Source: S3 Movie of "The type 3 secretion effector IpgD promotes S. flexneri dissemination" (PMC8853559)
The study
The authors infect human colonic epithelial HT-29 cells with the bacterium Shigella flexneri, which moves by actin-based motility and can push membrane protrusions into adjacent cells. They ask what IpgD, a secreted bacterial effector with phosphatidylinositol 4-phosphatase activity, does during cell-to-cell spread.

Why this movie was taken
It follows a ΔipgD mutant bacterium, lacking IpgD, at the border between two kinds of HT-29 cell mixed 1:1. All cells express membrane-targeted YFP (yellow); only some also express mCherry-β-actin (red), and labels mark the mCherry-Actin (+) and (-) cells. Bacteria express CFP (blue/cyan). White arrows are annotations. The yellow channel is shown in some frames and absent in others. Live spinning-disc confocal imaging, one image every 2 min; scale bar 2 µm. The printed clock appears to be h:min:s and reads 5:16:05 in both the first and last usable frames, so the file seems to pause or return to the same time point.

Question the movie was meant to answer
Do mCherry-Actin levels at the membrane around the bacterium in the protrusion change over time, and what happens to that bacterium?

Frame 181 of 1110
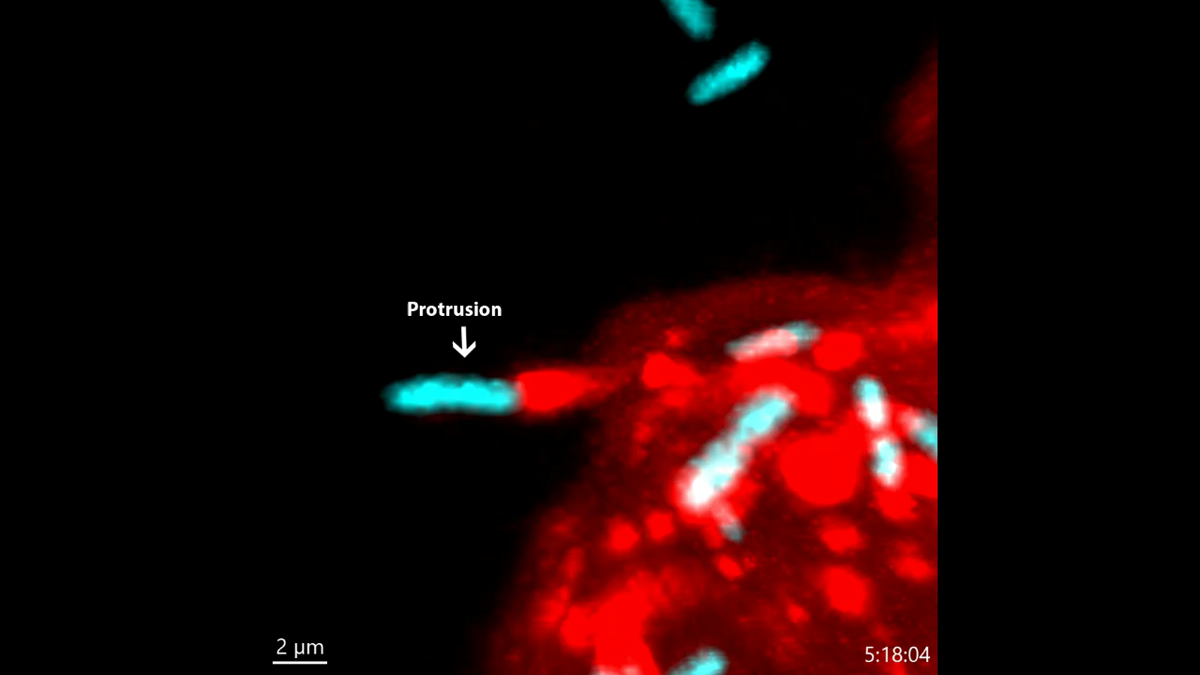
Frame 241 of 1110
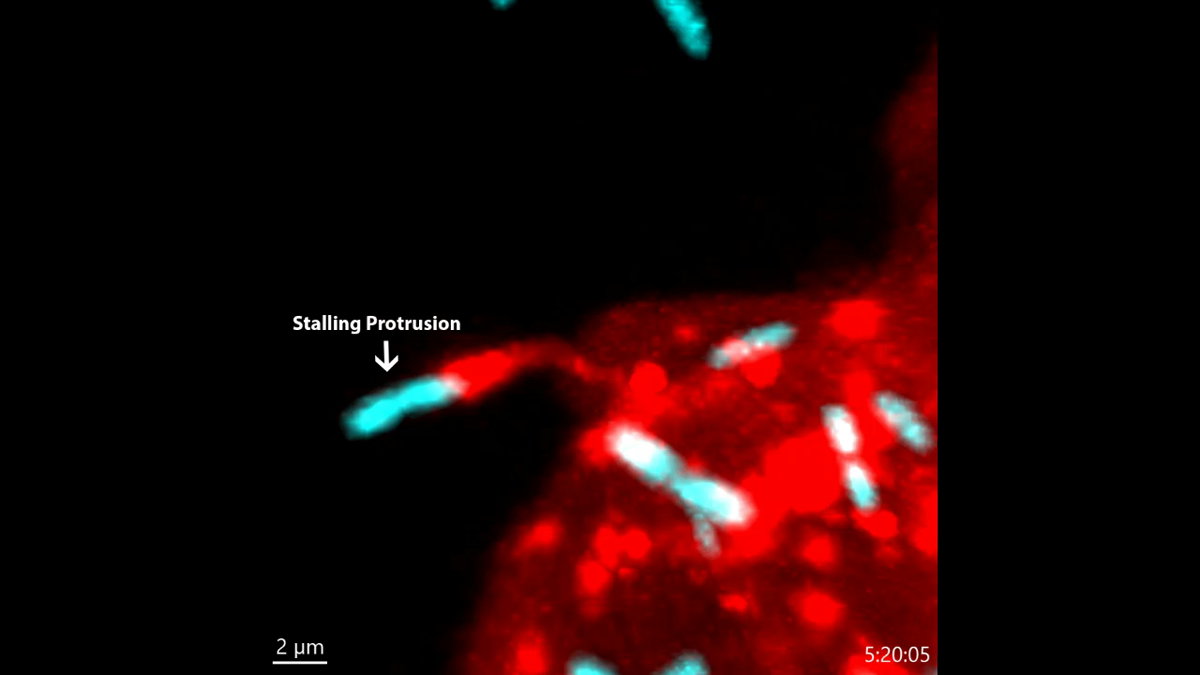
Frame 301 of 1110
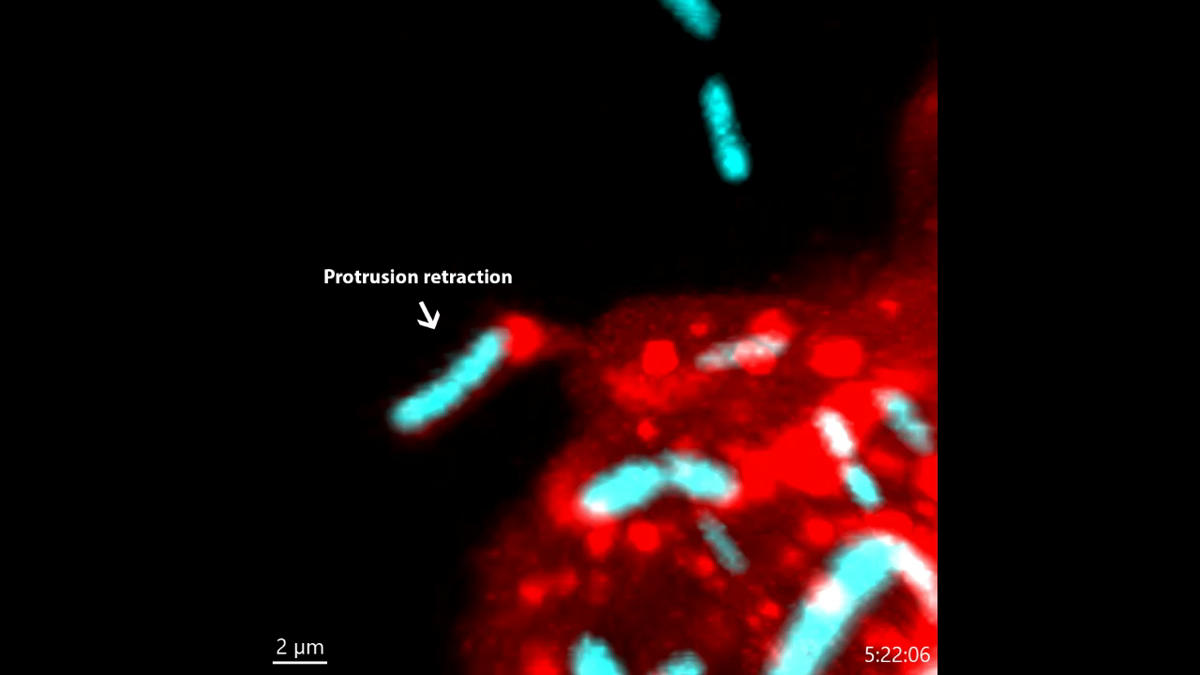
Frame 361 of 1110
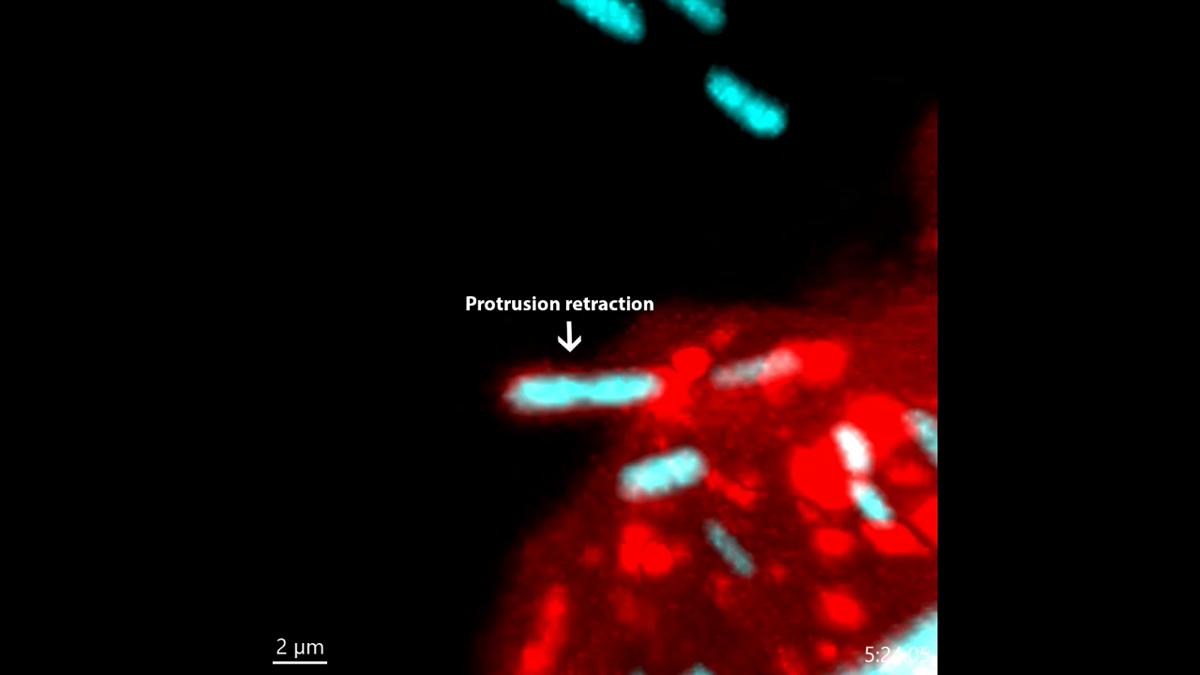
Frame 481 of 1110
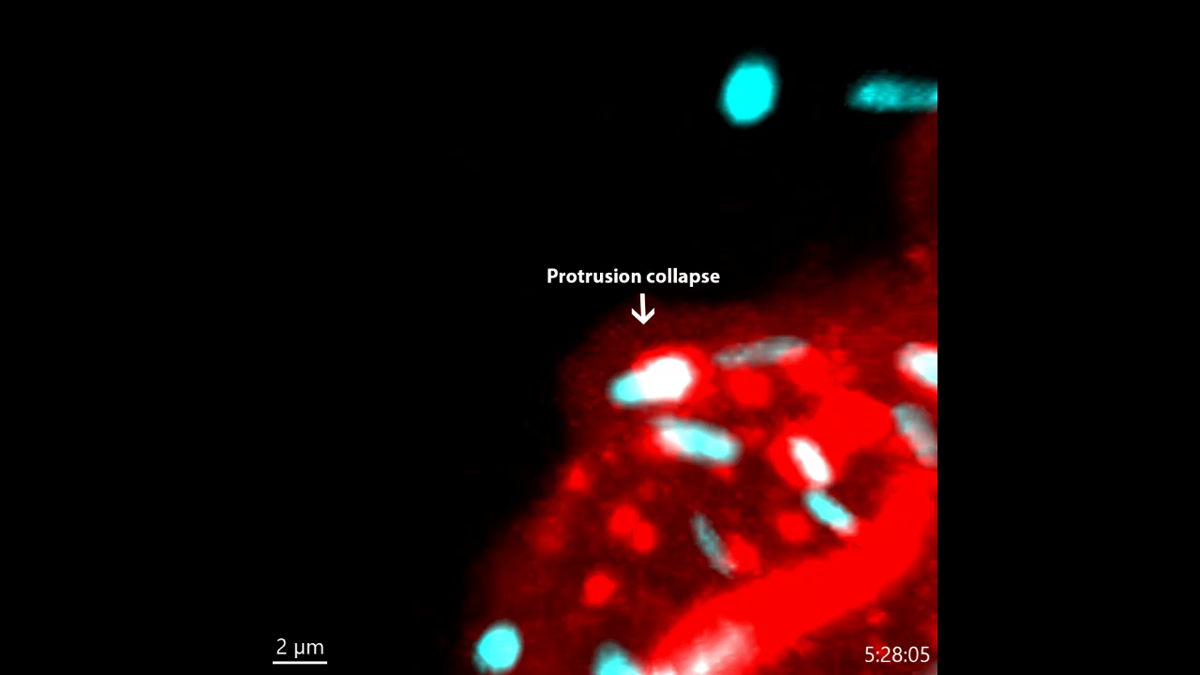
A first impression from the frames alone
Donor actin moves from a polar tail to a peripheral coat as the protrusion fails. Seen: the dense tail at the rear pole shortens to a compact cap between 5:20:05 and 5:22:06. In the same interval a faint rim becomes continuous around flanks and tip, then strengthens at 5:24:05 and remains at 5:26:04. The protrusion had barely shortened by 5:22:06, so passive concentration of existing cortex is a poor explanation for the first rise. Known: PI(4,5)P2 supports cortical actin assembly and membrane-cortex attachment, and IpgD consumes it. Inference: failed propulsion may be followed by, or caused by, formation of a cortex-like sleeve that pulls the membrane back. The sleeve could be new assembly or actin released from the tail. With 2 min sampling, cause and consequence cannot be separated, and there is no wild-type comparison with actin here.

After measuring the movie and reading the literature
Actin coat forms as a bacterium's protrusion fails
In one filmed event, an actin coat built up around a Shigella mutant that failed to push into the next cell while the actin tail behind it shrank; the paper already reports the coat, and nothing tests whether actin passed from tail to coat.

What is untested comes first: this movie is one event with one actin label, so it cannot show where coat actin came from, or whether the coat causes retraction.

A Shigella lacking IpgD pushes a finger from an actin-labelled cell into an unlabelled one, stalls, and is drawn back. Because only the donor carries mCherry-actin, the red outline around the bacterium is donor actin.

In this event (1 of 1) the outline is real. Red around the bacterium rises 19, 29, 64, 106 display units from 5:18 to 5:24 while the donor interior stays flat or falls. By 5:22 it surrounds tip and flanks in every sector, whatever mask or band width is used. The tail also shrinks between 5:20 and 5:22: its saturated area falls from 1.83 to 0.89 square micrometres and its long axis from 2.38 to 1.27 micrometres. The coincidence the first reader saw is there.

Two statements fail. The protrusion had lost a quarter of its reach by 5:22 (7.00 to 5.22 micrometres), too little to double the rim by crowding but enough that the rim cannot be placed before retraction. At 5:26 the bacterium lies essentially within the donor outline, so persistence of a protrusion coat is not established.

Does actin move from tail to coat? Summed display intensity lost by the tail resembles that gained around the bacterium in one interval, but the tail is clipped and the neck open. The earlier interval is ambiguous: tail size rises or falls with the mask used, and the faint rim switches sides. Signal over the bacterium is high and its apparent length changes, so soluble actin and some tilt are not excluded by the movie. Phalloidin correlation in S5 Fig favours filaments.

The source paper already owns the main observation. It labels this movie low, increasing and high, and plots the rise in failed spread of both strains and its absence in success, including the wild type. What I did not find described is the tail's decline. One further mutant failure, Fig 4B, shows it by eye; one wild-type success, Fig 4A, keeps a large tail with no visible rim; S5 shows both together, against a strict rule. S1 and S2 have no actin channel.

PIP2 is already substantial in nascent failing mutant protrusions while actin rises later and steeply, so something else may time the coat. Tail decline is a candidate, unproven. Neck-actin collapse is known in successful spread. Mostly an already reported result with a small side-observation.

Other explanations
1. Tail actin (filaments or released monomer) feeds the rim; about 0.2. Decisive test (photoactivation) not available. For: tail -296k and sheath +317k display units 5:20 to 5:22; saturated tail falls 2.19, 1.83, 0.89 um2 as the sheath rises 19, 29, 64; 1 of 1 further failure by eye (Fig 4B). Against: tail is clipped so the match is not a mass balance; total outside the donor changes 706k to 1085k 5:18 to 5:20 (partly my mask); neck is open to donor cytosol; S5 shows tail and rim coexisting.
2. Donor cytosol with soluble mCherry-actin fills the sleeve; about 0.15. No soluble marker here. For: high signal over the bacterium; retraction had begun. Against: S5 phalloidin correlation and F-actin around the delta-ipgD bacterium in Fig 5A.
3. Passive crowding by shortening; about 0.05 as main cause of the rise at 5:22, more at 5:24 when length had fallen 2.8-fold. YFP test not possible in S3 and poor in S2 (1 bacterium): 24.6 protruding; 44.1, 31.3 when distal beside other membranes; 20.2 at first retraction; 48.9-68.8 near the donor border. The late rise speaks for this rival but is contaminated by donor membrane.
4. Focus, tilt, brightness or splice artefact; about 0.05. For: apparent length 4.56 to 5.30 um, CFP saturation, side-switching faint rim. Against: donor median flat or falling, zero registration shift, rim lit in all sectors at two time points.

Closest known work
Nearest: PMC8853559 (source, opened): same rim rise, same failure, same mutant, plotted. Left as new: only that the tail shrinks in the same 2-min interval (1 movie event, plus 1 figure panel by eye), without mechanism.
PMC4786538 (review, opened in passages): on the success route the neck collapses, likely reflecting collapse of the underlying actin. So loss of tail/neck actin in a protrusion is itself known; here it accompanies failure.
PMC12165337 (opened in passages): restates neck-actin collapse before VLPs, IpgD countering de novo actin by uncharacterized machinery, and retraction of failed protrusions.
PMC4236203 (opened in passages): failed protrusions return bacteria to the primary cell; no actin-coat dynamics in passages seen.
PMC9647168 (review, opened in passages): repeats IpgD lowering protrusion actin.
PMC8593688 (opened in passages): mDia1 actin shell around Listeria invaginations, in the receiving cell and promoting spread; here the label is in the donor.
PMC6586355 (not opened, abstract only): actin networks compete for a shared pool in vitro.
PMC4363405 (Dragoi and Agaisse 2015): tried, not available; may show actin in Shigella protrusions, an open gap.

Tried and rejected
Tail-to-rim mass balance: the match 5:20 to 5:22 rejected as proof (clipping, open neck, mask edge). Rim onset before tail decline: I considered this as evidence against transfer and dropped it, because the 5:18-5:20 rim is one-sided and the tail trend depends on the mask. 5:24 tail area (0.30 um2) rejected: the rear pole is inside the donor outline and the segment is bright rim. Saturated-object sizes at 5:24/5:26 rejected: they merge with donor blobs. S2 YFP control: weak. Fig 4B pixel quantification not done: figure files are not in the sandbox. Searches for tail loss with coat in failed protrusions and network competition gave no direct match; not exhaustive.

